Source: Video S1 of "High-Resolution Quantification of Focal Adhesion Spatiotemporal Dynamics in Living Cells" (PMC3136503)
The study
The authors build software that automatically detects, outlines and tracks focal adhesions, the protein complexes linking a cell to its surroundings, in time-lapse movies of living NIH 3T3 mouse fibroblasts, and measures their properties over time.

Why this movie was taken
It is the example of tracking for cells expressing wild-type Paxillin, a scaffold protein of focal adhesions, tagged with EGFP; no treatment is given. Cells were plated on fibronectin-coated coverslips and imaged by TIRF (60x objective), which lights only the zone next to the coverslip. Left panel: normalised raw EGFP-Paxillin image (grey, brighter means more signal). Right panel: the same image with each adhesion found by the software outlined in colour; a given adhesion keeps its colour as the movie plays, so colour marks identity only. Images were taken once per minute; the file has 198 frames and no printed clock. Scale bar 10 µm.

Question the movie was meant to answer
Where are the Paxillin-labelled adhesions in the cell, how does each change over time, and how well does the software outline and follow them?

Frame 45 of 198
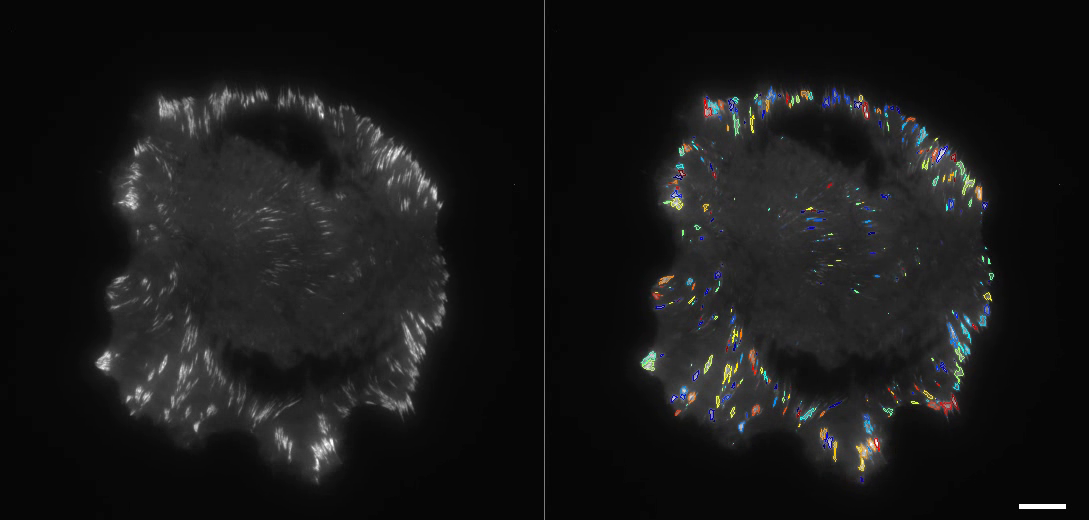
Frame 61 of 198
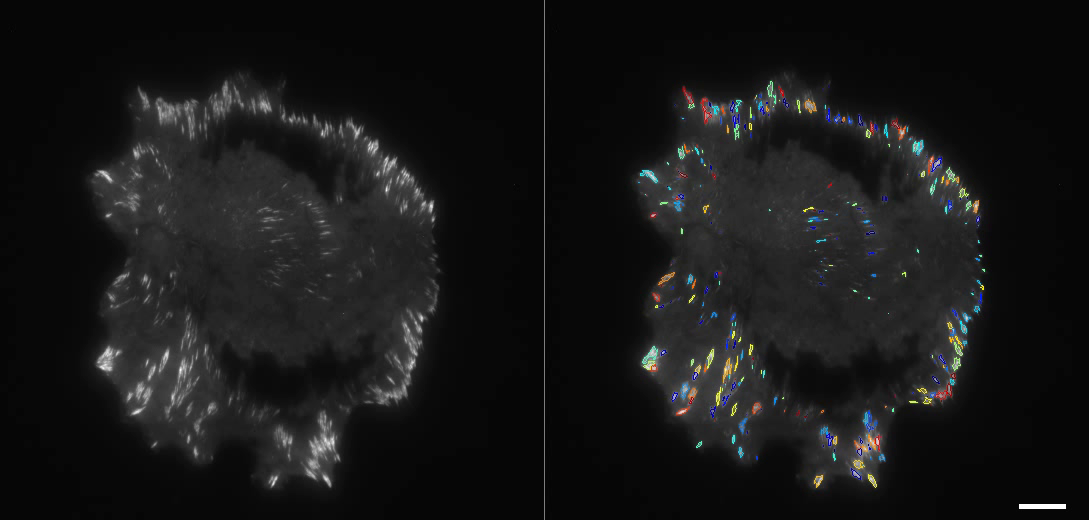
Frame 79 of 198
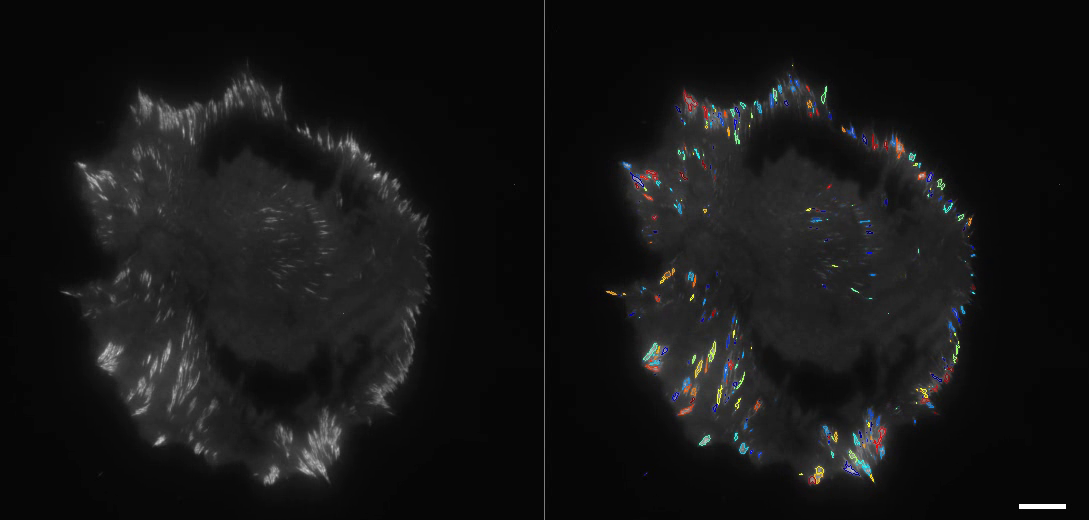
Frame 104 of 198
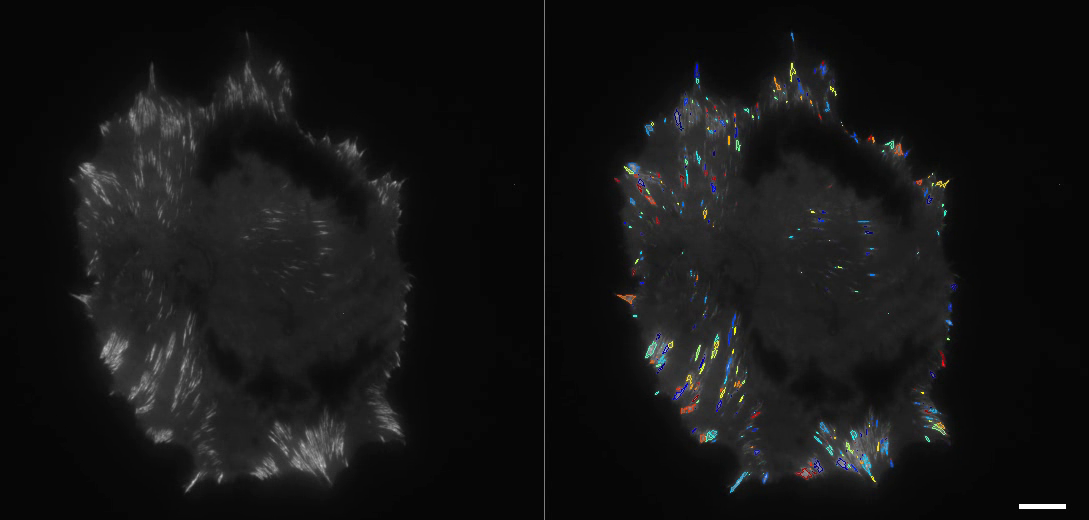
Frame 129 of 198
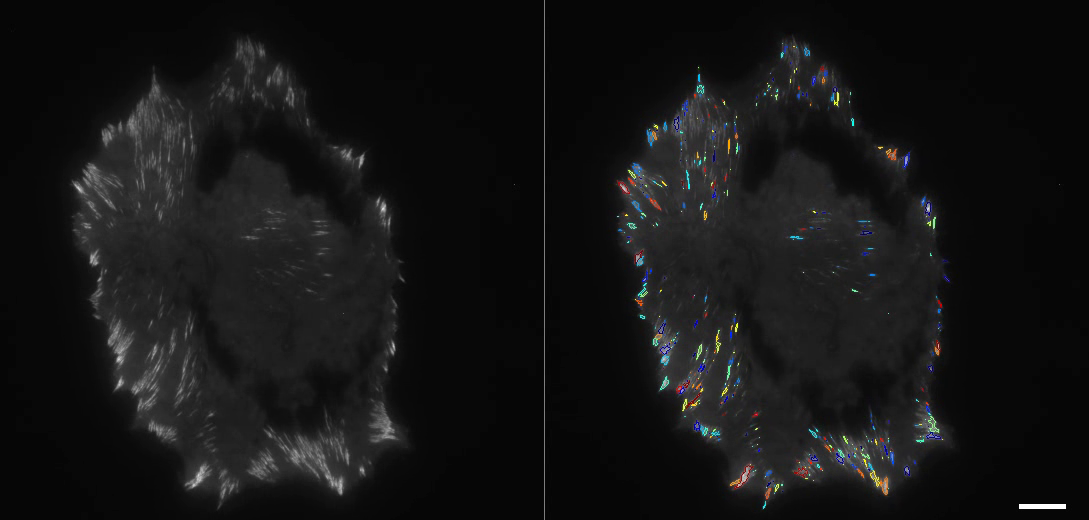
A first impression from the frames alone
Central adhesions keep a transverse alignment while the cell lengthens at right angles to it. Seen: early central streaks fan out from the left of the cell body. From about frame 45 the survivors are nearly parallel and point left-right. From about frame 51 many sit in two loose sets roughly 12 µm apart, the right one a near-vertical file. The cell changes from roughly round to taller than wide with concave sides, yet these streaks neither rotate nor drift much. Known: adhesions usually align with the actin bundles pulling on them, and those bundles often follow the cell's long axis. Inference: these adhesions may anchor a transverse ventral actin array, perhaps running under the nucleus, that keeps an earlier stress direction while the edge is rebuilt.

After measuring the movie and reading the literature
Mid-cell anchors keep old direction, draw together
In one fibroblast that grew taller and narrower over three hours, anchors in its left margin turned to point along its new length, while long-lived anchors under its middle kept pointing crosswise and their left and right halves crept about 4 micrometres toward each other.

The tests that would settle the cause, imaging actin and the nucleus and cutting a presumed fibre, cannot be run on this movie. What follows is one cell, and cause stays open.

A spread fibroblast holds on with adhesions at its margin and a smaller set beneath its body. Here the two populations part company. The cell starts slightly taller than wide, rounds up to an axis ratio of 1.10, then lengthens to 1.68. In the left margin, adhesions turn with it, from 36 and 58 degrees off the long axis to 8 and 19. The central streaks, measured the same way, begin at 71 degrees and end at 80. The method can see realignment, so its absence in the centre means something.

The first reader's account needs correcting. Central streaks were already crosswise on average in the first frames; what changes is their spread, from 39 to 10 degrees, gradually. The final tightness is weaker at low thresholds. Single streaks rotate, by as much as 46 degrees. And the sets move: the left slides right nearly 3 µm, the right slides left 0.7 to 1.8 µm. Counting each place once, 24 of 26 left and 11 of 12 right streaks move inward. The shortening runs along the streaks, with none detectable vertically, and about three quarters of it is over by frame 135, when only a fifth of the cell's narrowing has happened.

The likeliest reading is a contractile crosswise actin array under the cell body that outlasts edge rebuilding. Fibrillar-type adhesions held by deposited matrix would look similar. Passive persistence is hard to dismiss for the direction alone: only 4 of 17 apparently new streaks arose in empty places, so renewal is hardly shown; it does not explain the convergence. Selective death of oblique streaks was not significant, and left-right intensity coupling gave no support.

Repetition is poor. Neither of two other movies shows crosswise alignment, though both use other constructs; the mutant-Paxillin cell shows weaker convergence along its own streaks, the FAK cell none that is clear.

The source paper draws this cell's adhesions coloured by time in Figure 2C, where the late horizontal streaks are visible, but the passages read do not discuss them. The nearest work describes thin, adhesion-capped stress fibres that assemble mostly under the nucleus; transverse ventral fibres and sliding with fibre shortening are also known. What remains is the divergence within one cell: left margin turning, centre holding and drawing together. That is a modest new case of a known kind.

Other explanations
1. Fibrillar-type adhesions, or adhesions held by deposited fibronectin (about 25%). For: central, slow, inward; fibrillar adhesions need force to form but little to persist (PMC9462884). Against: described as rich in tensin and alpha5beta1 rather than Paxillin, which does not exclude them. No fibronectin image.
2. Passive leftovers: slow turnover alone keeps an old direction (about 15%). For: the mean axis was transverse from frame 1, the two oldest streaks span nearly the movie, and 13 of 17 apparent late births were at places already occupied, so renewal of direction is barely shown. Against: passive relics should not converge.
3. Whole-cell narrowing carries everything inward (about 5%). For: mean width falls 26% in frames 45-195. Against: 75-80% of the closure but only about 21% of the narrowing is done by frame 135; width was even slightly up at frame 75 (72.8 to 74.1 µm) while the gap was closing; the right edge's jump in frames 155-168 has no matching step.
4. Selective loss of oblique streaks explains the tightening: not established. Lives over 60 min: 26%, 15%, 8% for streaks <20, 20-45, >45 deg off axis, but Spearman p = 0.50.
5. Drift, threshold or bleaching: rejected for the mean axis and the convergence; the final tightness does depend partly on threshold.

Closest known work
Nearest, PMC7877910 (opened): thin cortical stress fibres with focal adhesions at both ends, about 80% assembling under the nucleus. Same: ventral, central, adhesion-capped. Differs: actin and myosin imaged, in U2OS and MEF; called less contractile and more dynamic; passages read do not follow direction against a changing long axis. Left as new: one cell in which centre and margin adhesions take different directions while the centre converges.
PMC4714978 (opened): ventral stress fibres from fused arcs align their end adhesions and typically lie perpendicular to migration. Differs: lamella-derived.
PMC7463699 (opened): says stress fibres preferentially align with the polarity axis, and rear retraction brings fibre shortening with adhesion sliding. Differs: rear of the cell.
PMC6639384 (opened): inner/outer and pointing/parallel adhesions by FRAP; no long-term direction.
PMC9462884 (opened): fibrillar adhesions, tension-dependent movement to the centre, persistence without tension. Differs: tensin and alpha5beta1.
Abstracts only: PMC11217342 (sliding and rapid disassembly after KANK1 activation), PMC8007706 (inward-sliding mutant adhesions).

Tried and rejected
Drift, duplicate frames, saturation, bleaching as causes. Selective survival: trend only, p = 0.50. Rotation of long tracks toward crosswise: deviation 11.5 then 11.9 deg, p = 0.68. My earlier claim that new streaks renew the direction: withdrawn, since 13 of 17 late tracks began where a streak already was. Left-right intensity coupling: too few pairs. S3: too sparse for orientation. Single-track angles are noisy. A fixed bright pixel at y about 313 was ignored. Searches for direction memory perpendicular to elongation gave no direct match.

